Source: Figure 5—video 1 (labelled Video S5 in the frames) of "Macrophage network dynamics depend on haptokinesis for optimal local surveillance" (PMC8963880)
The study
The authors embed mouse bone marrow-derived macrophages in 3D matrigel, film them for about a day, and test how actin, actomyosin contractility and integrin adhesion affect cell shape, movement and the uptake of particles or dead cells by a macrophage population.

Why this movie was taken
It belongs to the bead-sampling assay. Wild-type macrophages (unstained, grey phase contrast) share the gel with 3 µm fluorescent beads (shown in red) carrying phosphatidylserine, an "eat-me" signal. After a title card, the first part shows vehicle-treated control cells and the second part cells treated with Y27632 (30 µM), a ROCK inhibitor that lowers actomyosin contractility. The parts run one after the other; the Y27632 part is a small cropped field on black. Each covers about 20 h, imaged every 15 min on an Incucyte S3 with a 20× objective. No scale bar is visible in the frames checked.

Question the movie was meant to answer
How do macrophages behave and interact with the beads over time, with and without ROCK inhibition?

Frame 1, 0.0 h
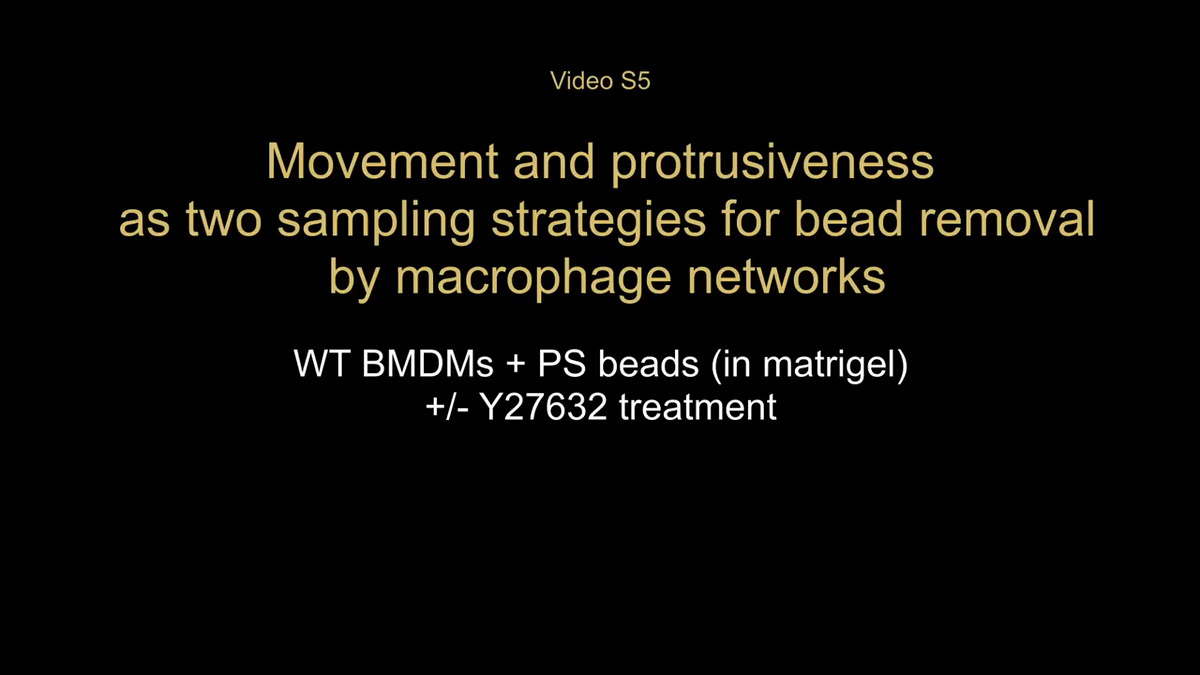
The system is a population of mouse bone marrow-derived macrophages suspended in matrigel, a laminin- and collagen IV-rich gel, sharing that space with 3 µm beads that carry phosphatidylserine. Dying cells expose this lipid on their surface, and macrophages are known to recognise it through receptors such as TIM-4 or through bridging proteins such as MFG-E8. Receptor engagement then drives Rac-dependent actin assembly, which wraps membrane around the target and internalises it. The beads cannot move toward a phagocyte, so a macrophage must first make contact, either by carrying its whole body through the gel or by staying put and reaching out with protrusions.

The experiment sets these two routes against each other. ROCK normally promotes myosin II activity, which helps a cell squeeze its body forward and retract its rear. Y27632 blocks ROCK, so treated cells would be expected to extend longer, poorly retracted processes, as macrophages lacking RhoA and RhoB do (PMC4848558). Whether they also translocate less is harder to predict: in other work this drug trapped monocytes in dense collagen (PMC4848558) but left dendritic cell migration in matrigel unchanged (PMC5936769). How reach and movement share the work here is the question.

This opening frame is only the title card, which names wild-type cells, PS beads and treatment with or without Y27632. It shows no cells, so the starting shape, spacing and bead load of the macrophages remain unknown.

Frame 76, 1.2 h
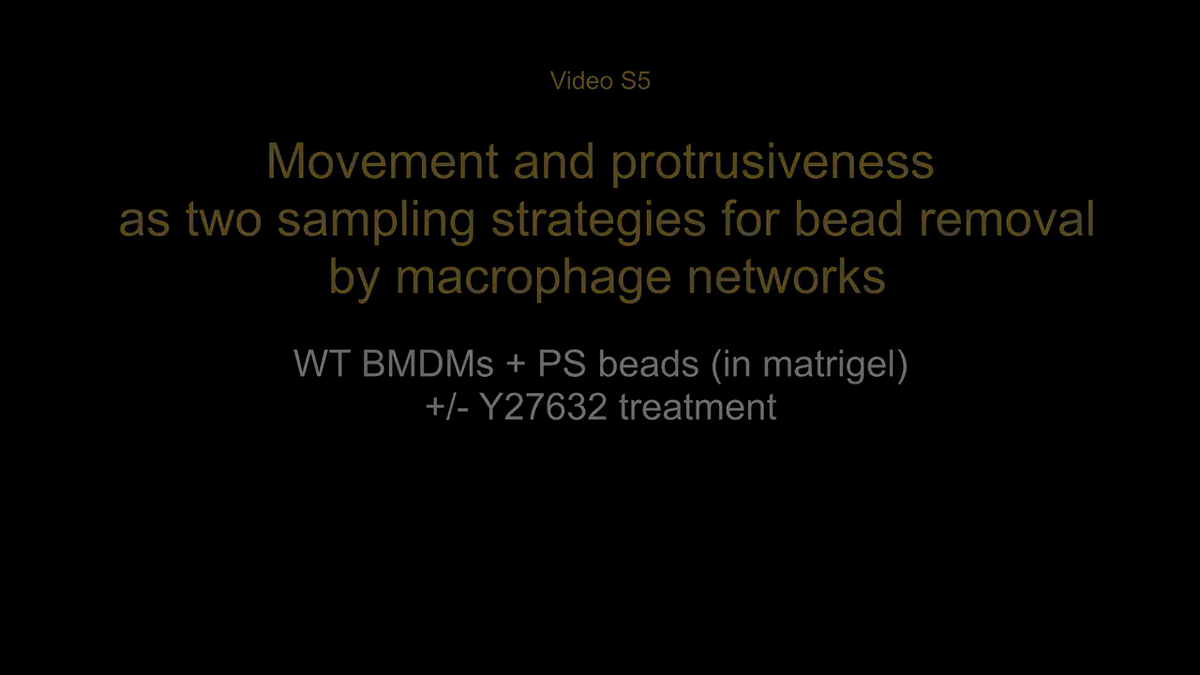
The macrophages have still not come into view, so this interval says nothing about their movement, protrusions or bead uptake; the title card is only fading out. The 1.2 h label is worked out from the frame number and counts title frames, so it should not be read as 1.2 h of macrophages living with beads in the gel.

That matters for what comes next. In other work, phagocytes engulf a particle of a few micrometres within minutes of touching it, so at 15 min per image, capture itself will probably look like a single step. The slower, visible part should be the search: how long a bead waits until a cell body or a protrusion reaches it. The first control frame will have to serve as the baseline for cell shape and for beads already taken up.

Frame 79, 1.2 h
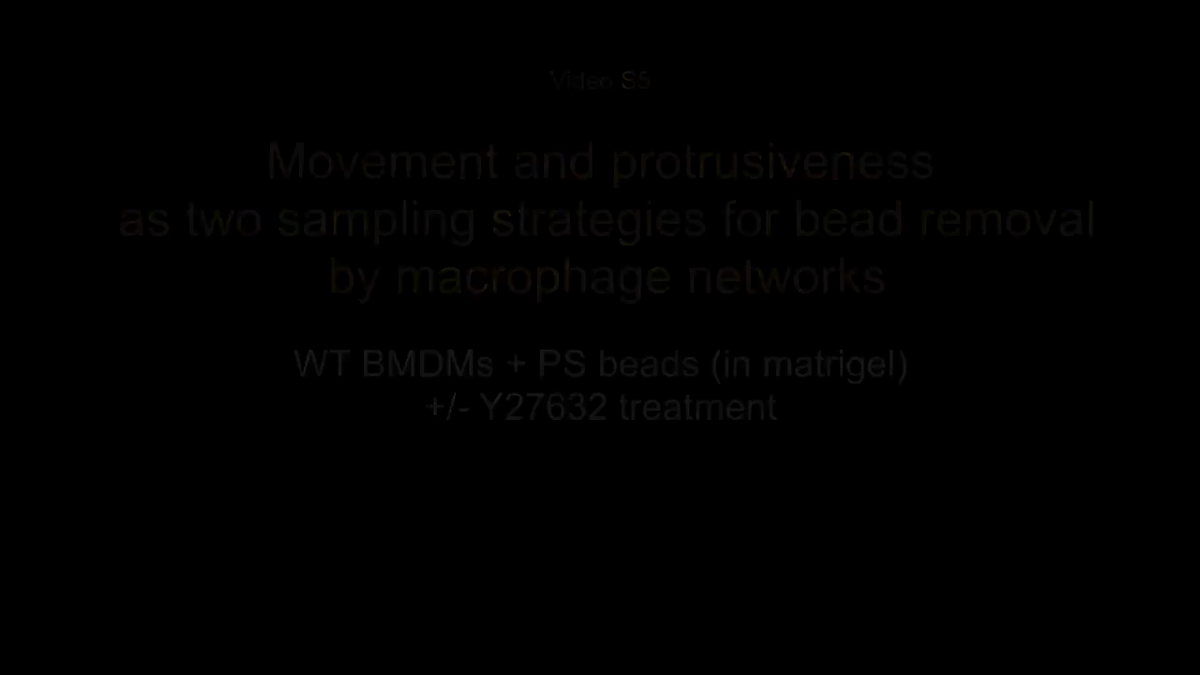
The macrophages are still out of view: only the last trace of the title card remains, so this interval adds no evidence about their shape, movement or bead uptake, and the baseline is still to come.

One thing worth settling before the cells appear is what will count as uptake. A bead lying over a macrophage in a flat projection of a 3D gel could be inside it, stuck to its surface, or simply above or below it. The beads have no motor of their own and the gel should hold them nearly still, so a bead that starts to travel with a cell body, or is drawn inward along a protrusion, has probably been captured. Even that would not separate binding from full engulfment, although sustained co-movement and clustering of beads near the cell centre would favour internalisation.

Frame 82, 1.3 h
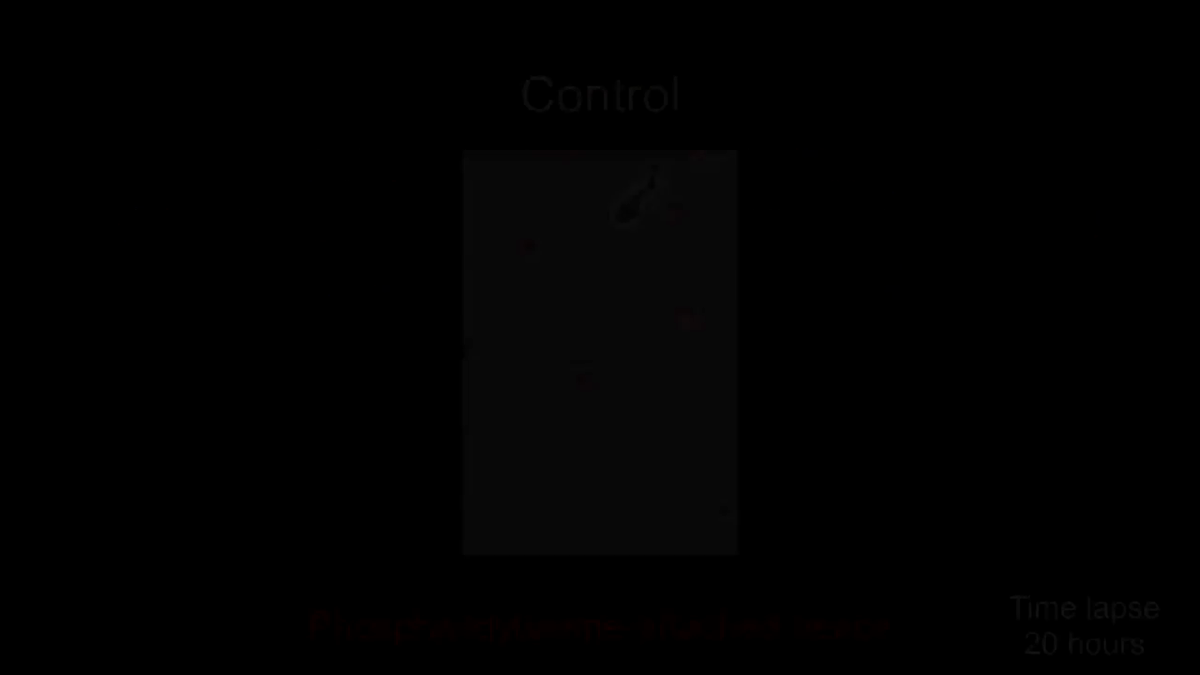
The control population now comes into view, and its clearest member is an elongated macrophage with a broader body tapering to a narrow end, sitting near several PS beads that appear still free. An elongated shape suggests the cell has already polarised and gripped the gel rather than staying round. In other work, macrophages in matrigel use integrins to hold laminin and collagen fibres while actin pushes one end forward and myosin II pulls the body along. Which end leads here cannot be told from one frame.

One bead lies just beside this cell, within about a body length, while the others sit apart with no obvious macrophage over them. The nearby bead is therefore a candidate for early sampling, but nothing shows contact yet. The image is still fading in, so thin protrusions and fainter cells may be missed, and this is only a provisional baseline.

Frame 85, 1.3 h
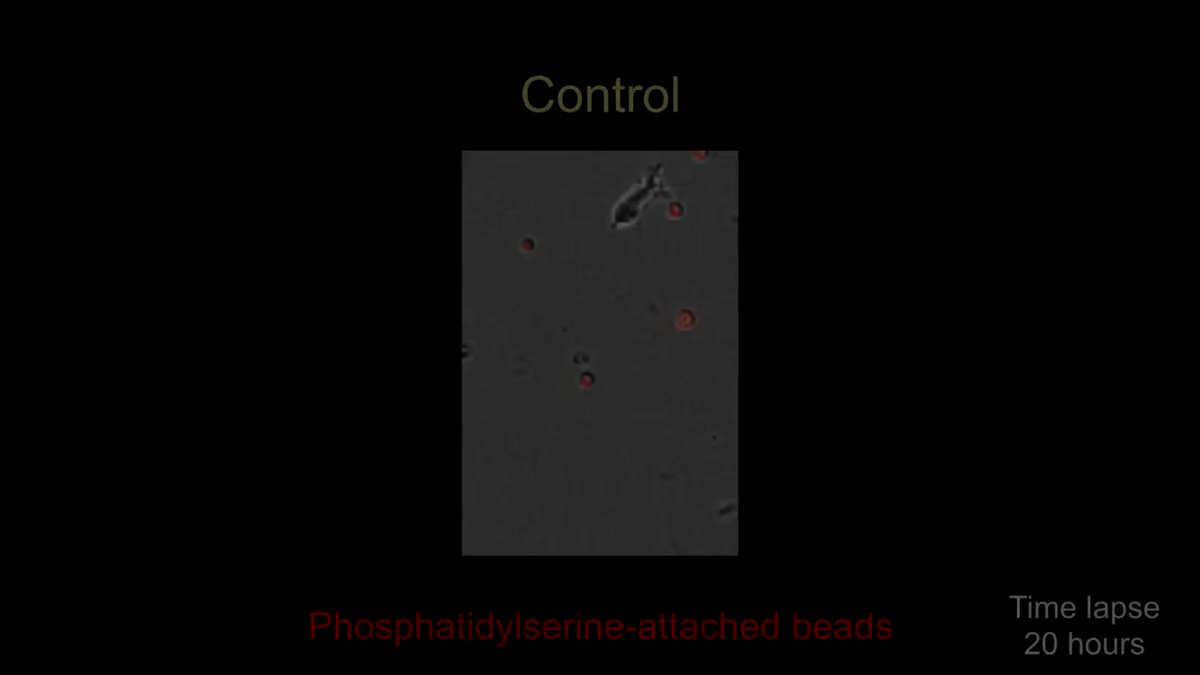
The control macrophage has a forked narrow end, and one branch points at the nearest PS bead and stops at or just short of it, which sharpens the earlier picture of a simple taper. Because the image is still fading in, this is better detail rather than new growth. Such branches are probably actin-driven protrusions exploring the matrix, and a PS receptor at the tip could catch the bead before the body arrives. The fork could instead be a trailing end still gripping the gel, and depth could make a gap look like contact. The bead has not been drawn in, so uptake is not shown.

The cell is roughly five bead widths long, perhaps 15 µm if the beads appear near their true size. The other beads inside the field lie more than a body length away with no clear macrophage over them, so this cell would have to move or extend much further to sample them.

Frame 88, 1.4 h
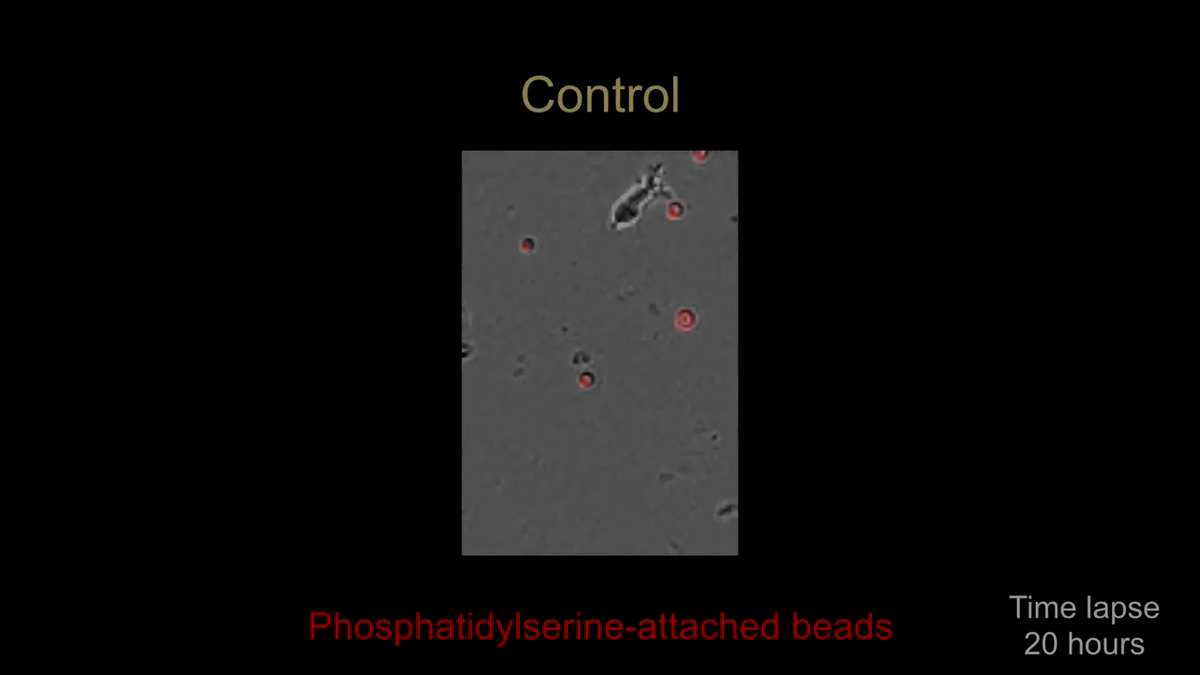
The macrophage and the beads have not changed: the cell keeps the same outline, the same forked narrow end and the same position, and every bead stays where it was. The fade-in is probably still showing the same starting image, so this stillness says nothing about how fast the cell moves or whether the gel holds the beads in place.

The clearer view does firm up the baseline. The branch facing the nearest PS bead now seems to reach almost to its edge, but the bead remains outside the cell outline, so the macrophage may be touching it without having visibly engulfed it. The bead farther from the cell looks broader and ringed, probably because it lies at a different depth, a reminder that apparent neighbours may not share a plane. Macrophages are sparse here, with only possible cell parts at the field edges, so sampling the distant beads would depend largely on this one cell or on newcomers.

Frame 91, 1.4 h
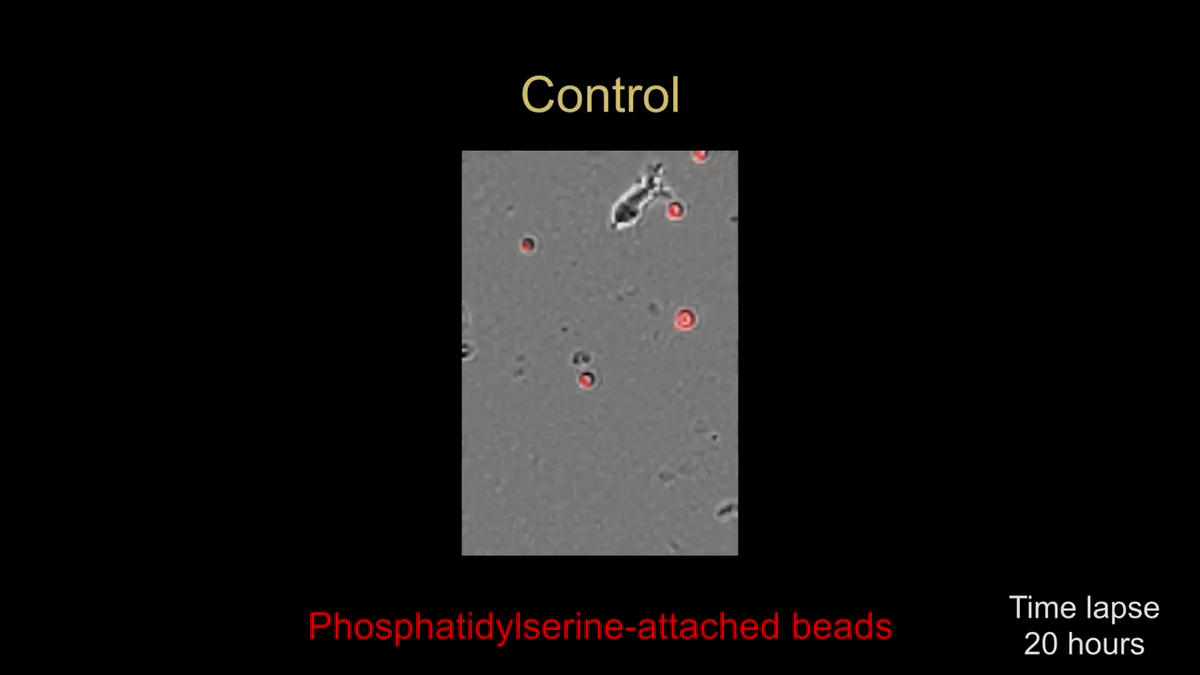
The macrophage and the PS beads again show no change: the cell keeps its outline and forked narrow end, and all the beads hold their positions. The image has only brightened to nearly full contrast, so this stillness says nothing about motility or about how firmly the gel holds the beads.

The baseline is now easier to read. The branch tip meets the rim of the nearest bead in projection, yet the bead stays outside the cell body, which fits early contact or a near miss in depth rather than completed engulfment. The small dark object beside one distant bead has no cell-like outline or protrusions, so it is probably debris or an out-of-focus particle, and that bead still appears unsampled. The next informative sign would be this nearest bead moving with the cell or being pulled inward.

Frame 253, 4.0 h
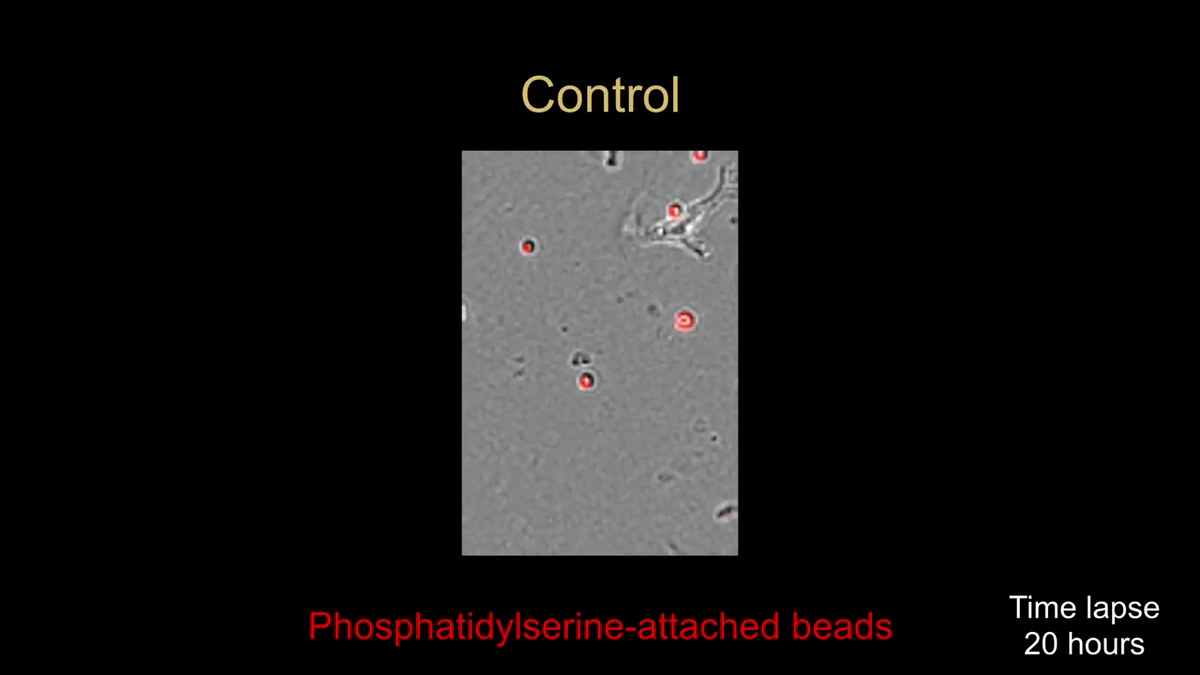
The control macrophage is now searching actively and has brought its body up to the nearest PS bead, after the still opening image ended. It first stretched into a spindle, with a long process pointing away from that bead, then pulled in to a compact shape with rounded lobes. It next spread across to the bead and sent branched arms past it, leaving a faint veil behind. This cycle probably reflects actin pushing out protrusions while myosin II and adhesion turnover withdraw others, so the cell explores by reshaping as well as by moving.

The bead now overlaps the cell's edge but has held its place relative to the other beads, so binding or early wrapping is plausible and capture is unproven. The branch that earlier seemed to touch it withdrew without moving it, which argues against firm capture then. The more distant beads remain unsampled; a new dark object at the field's edge may be another cell arriving.

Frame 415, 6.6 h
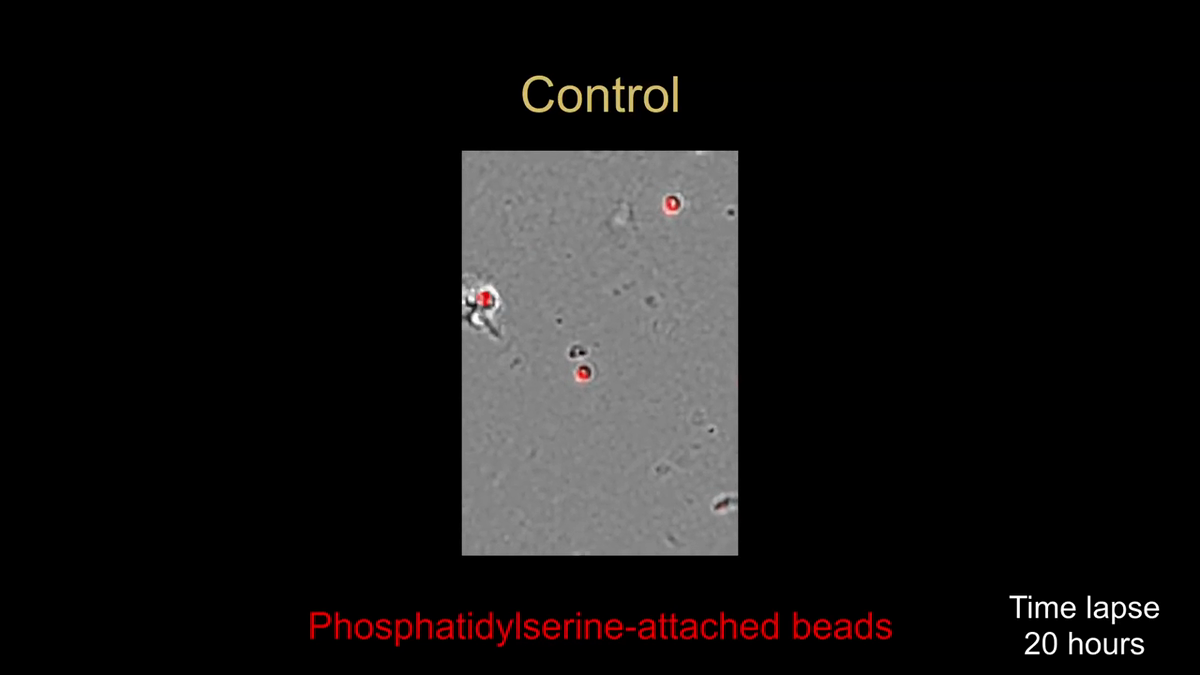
The control macrophage becomes a mobile collector: one cell, in view throughout, crosses the field, takes up two PS beads and carries them along. It first left the nearest bead, which kept its place, so their overlap was a near miss or brief contact, not capture. It then stretched into a spindle with one end at the ringed bead, brought its body over that bead and moved off with it. In less than an hour of recording it carried this cargo roughly ten bead widths to the distant bead on the far side, which left its site with the cell in turn.

The two bead signals then overlap as one cluster that travels with the cell to the field edge. Sustained co-movement favours internalisation, although firm surface binding could look similar. Arms were extended and withdrawn throughout, fitting actin-driven probing with actomyosin retraction and body translocation.

A further bead at the field edge disappears as another macrophage enters that corner, so a second cell may be collecting too. The bead beside the debris remains unsampled, so uptake depends on the route taken, not on PS alone.

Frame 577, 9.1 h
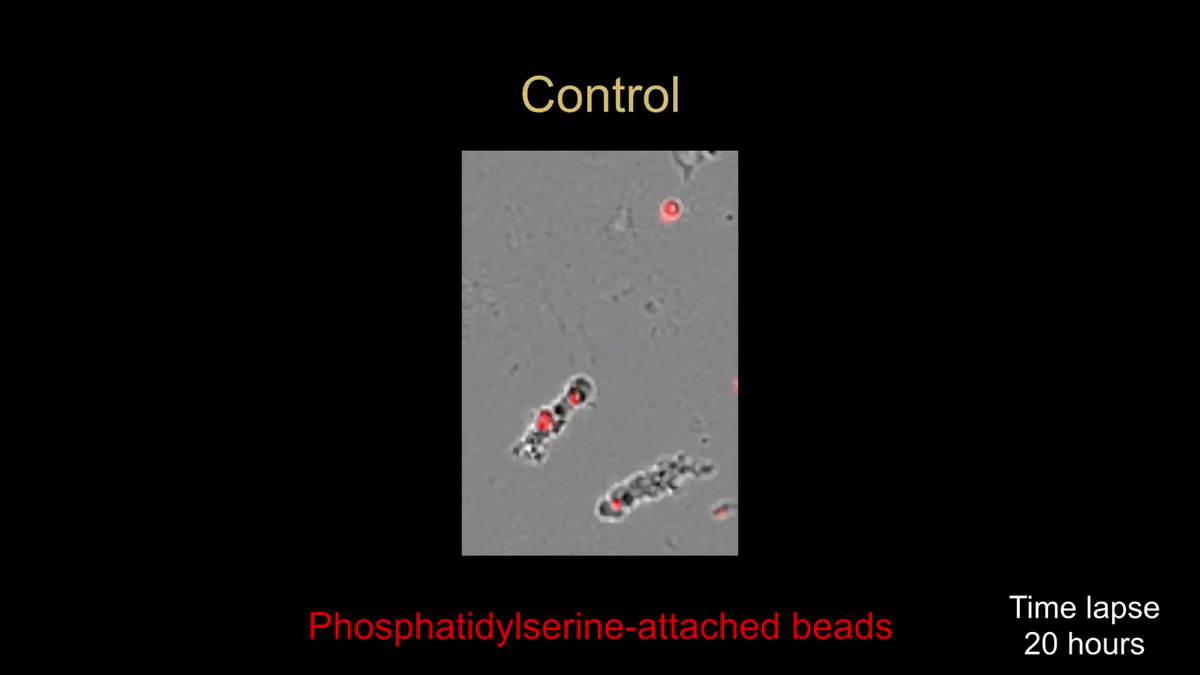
The control macrophages keep collecting, and two of them now meet. The first collector slips out of view twice, leaving at most fine branches at the field edge, and a bead-loaded cell comes back in at the same place. It shows one bead-sized signal instead of the earlier cluster, so it is either the same cell with its beads superimposed or another cell. This cell reaches the PS bead beside the debris with a branched front while its cargo rides near the rear; the debris vanishes at once and was probably picked up. The bead stays at the cell's front for over an hour while finger-like branches grow beyond it, then shifts rearward into the body and leaves with the cell, which supports capture and probably engulfment.

A second macrophage arrives with a bead signal of its own. No free bead sat there before, so it was probably captured elsewhere. The branches of the two cells meet front to front, and by the next image, 15 min later, both have reshaped and turned away, each keeping its beads. That would fit contact repulsion, although ordinary branch turnover could do the same.

A third extends branches from the field edge near a free bead, which stays put. Sampling is shared by several roaming cells.

